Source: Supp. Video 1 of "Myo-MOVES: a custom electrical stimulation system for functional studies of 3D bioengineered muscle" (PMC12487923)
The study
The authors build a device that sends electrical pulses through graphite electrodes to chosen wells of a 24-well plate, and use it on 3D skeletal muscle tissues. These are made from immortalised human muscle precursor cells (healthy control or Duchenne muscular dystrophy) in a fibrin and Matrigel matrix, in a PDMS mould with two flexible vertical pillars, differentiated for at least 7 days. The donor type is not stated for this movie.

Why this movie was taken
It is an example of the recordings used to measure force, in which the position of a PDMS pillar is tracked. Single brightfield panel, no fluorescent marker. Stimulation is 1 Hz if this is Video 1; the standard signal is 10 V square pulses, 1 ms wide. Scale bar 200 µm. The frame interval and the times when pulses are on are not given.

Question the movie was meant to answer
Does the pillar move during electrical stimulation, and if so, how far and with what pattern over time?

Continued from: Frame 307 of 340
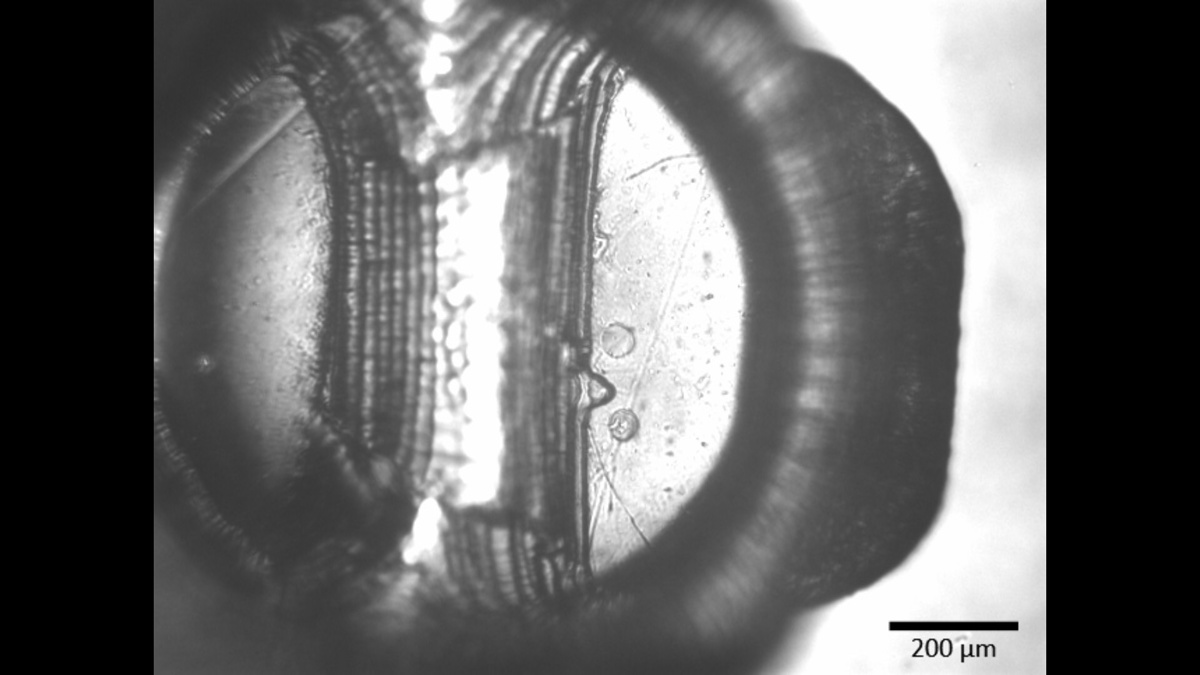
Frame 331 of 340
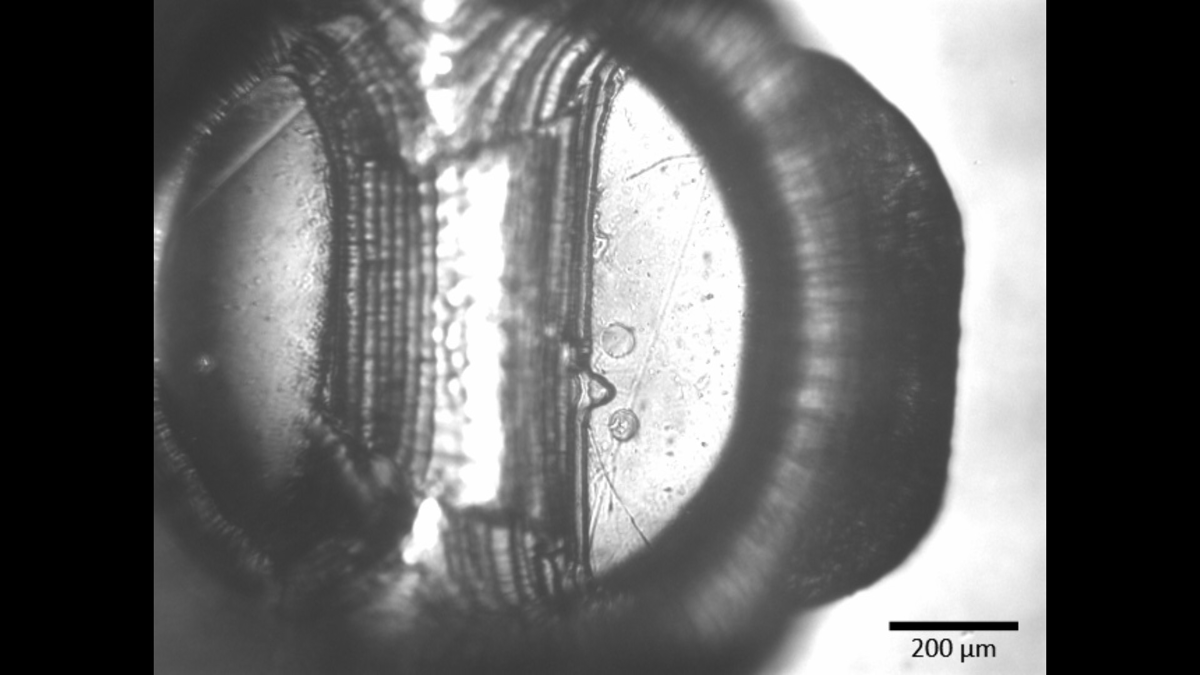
The muscle stays relaxed through a third expected beat. A twitch starting near frame 323 would have held the pillar roughly 20 µm inward at 327 and about 6 µm inward at 331, yet pillar rim, inner marks and tissue margin move only about 0.2 µm, outward, from 307 to 331. The train has probably ended, although failed excitation remains untested without another pulse.

The stillness extends the quiet period since the fifth relaxation to about 70 frames, nearly 3 s if pacing was 1 Hz. Cultured myotubes can fire spontaneously when their membrane potential is unstable, so this silence suggests, without proving, that potassium and chloride conductances hold most membranes below threshold. Weak or uncoordinated activity in a few myotubes could still escape detection, because the pillar reports only their summed pull.

The resting position shows no slow contracture. The faint drift goes the other way, toward lower tension, so the matrix or the last active tension is probably still easing as passive tension and pillar elasticity come into balance.

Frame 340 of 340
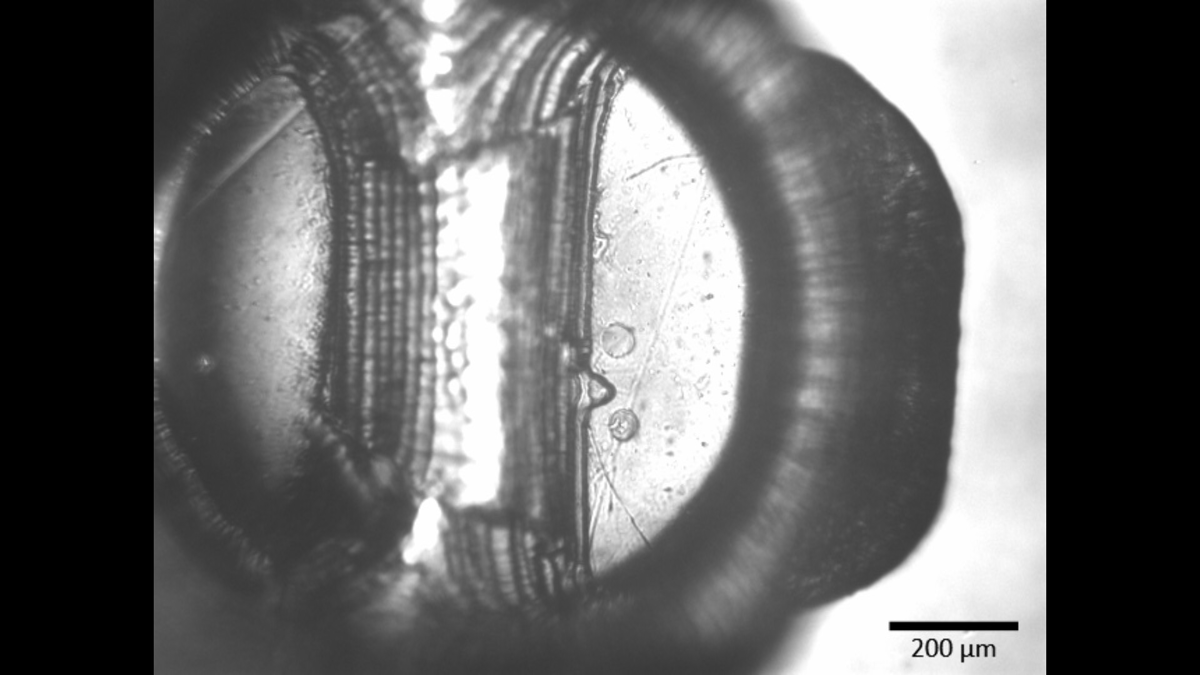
The muscle stays relaxed to the end of the recording: pillar rim, inner marks and tissue margin show no measurable movement from frame 331 to 340, so the slow outward drift has ended too. The next beat on the old rhythm would fall near frame 348, so this stretch adds to the resting baseline but does not test a fourth missed beat. Relaxed myotubes probably keep calcium low and nearly all cross-bridges detached, leaving passive tension balanced by the bent PDMS.

Over the frames followed here, the pillar does move: five twitches of roughly 22-23 µm, the first caught only partway, recur every 25 frames with fast pulls, slower releases and full returns, then stop. They are the second half of a train of ten on the same beat, which starts at frame 23 after a quiet stretch. Across all ten the pull falls steadily from about 26 to 22 µm, roughly 16%, while relaxation quickens. That pattern fits a paced train of unfused twitches, probably at 1 Hz. The decline could be an initial boost wearing off or mild fatigue; faster rather than slower relaxation favours the first. Without pulse timing, pillar stiffness or donor identity, these strokes cannot be converted into force or linked to healthy or Duchenne muscle.

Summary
Human myotubes in this engineered muscle shorten together and bend the flexible PDMS pillar around which the tissue appears to loop. In skeletal muscle generally, excitation releases calcium through RyR1 and loads cross-bridges; SERCA then clears calcium, and here the bent pillar probably helps re-stretch the tissue. The notes follow frames 149-340. The first twitch was caught in its late rise at 149, peaked at 150-151 and relaxed by about 172. Four more began at 173, 198, 223 and 248, peaking two to three frames after onset. Each pulled the pillar roughly 22-23 µm inward, then released it almost completely within 13-14 frames of onset. These are the last five of ten twitches: the train starts at frame 23 after 22 quiet frames and keeps a 25-frame beat throughout. Across it the pull falls from about 26 to 22 µm and relaxation quickens. After about 259 the muscle stayed quiet to 340, missing expected beats near 273, 298 and 323. Pillar and collar moved together, without visible slippage. If pacing was 1 Hz, the recording ran at about 25 frames per second and the train lasted 10 s.

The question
The movie answers the movement question clearly, but the link to stimulation only partly. The pillar moves inward by 22-26 µm per twitch, with a fast pull, slower release and near-complete return, repeating every 25 frames. Frames 172-176, 198-201, 223-226 and 248-251 show the pulls; frames 197, 222 and 340 show rest. This fits unfused twitches paced at about 1 Hz, and the abrupt start and stop fit a pulse train. In the paper's 50 Hz movie, what looks like the same pillar is pulled about 43 µm in one fused contraction that sags to about 17 µm before release, over about 250 frames, as long as ten beats here. However, no pulse marker or measured frame interval is available, so neither the cause nor the frequency in hertz is proven. Force cannot be calculated without the pillar's stiffness and the height at which the tissue pulls.

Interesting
1. The muscle is silent before the train (1-22) and after it (about 259-340). Its myotubes may have stable resting membranes and depend on external excitation. Confidence is moderate, because weak or uncoordinated twitches would not move the pillar. Long unpaced recordings with calcium imaging, then a test pulse, would check this.

2. The muscle pulls in two to three frames but needs about four more to reach half-relaxation. Calcium clearance or cross-bridge detachment may limit relaxation. The asymmetry is clear; its cause is uncertain, since matrix viscosity also contributes. Faster imaging of calcium and pillar together, with partial SERCA inhibition, could separate these.

3. The tissue collar moves with the pillar and barely changes thickness (compare 149 and 197), by about 1%. The loop may mainly transmit force made between the pillars. Confidence is low, because myotubes there could contract without thinning the collar, or shorten along the optical axis, and pillar tilt could cause the small difference. Staining sarcomeres and tracking collar strain and calcium would show whether these cells are active.

4. Over ten twitches the pull drops about 16% while half-relaxation shortens from about five to four frames. Fatigue tends to lengthen relaxation in rat muscle [PMC12278345], so an initial boost may be wearing off, perhaps with less calcium released per pulse. The trend is clear; the cause is a guess. Calcium imaging and a second train after rest would test it.

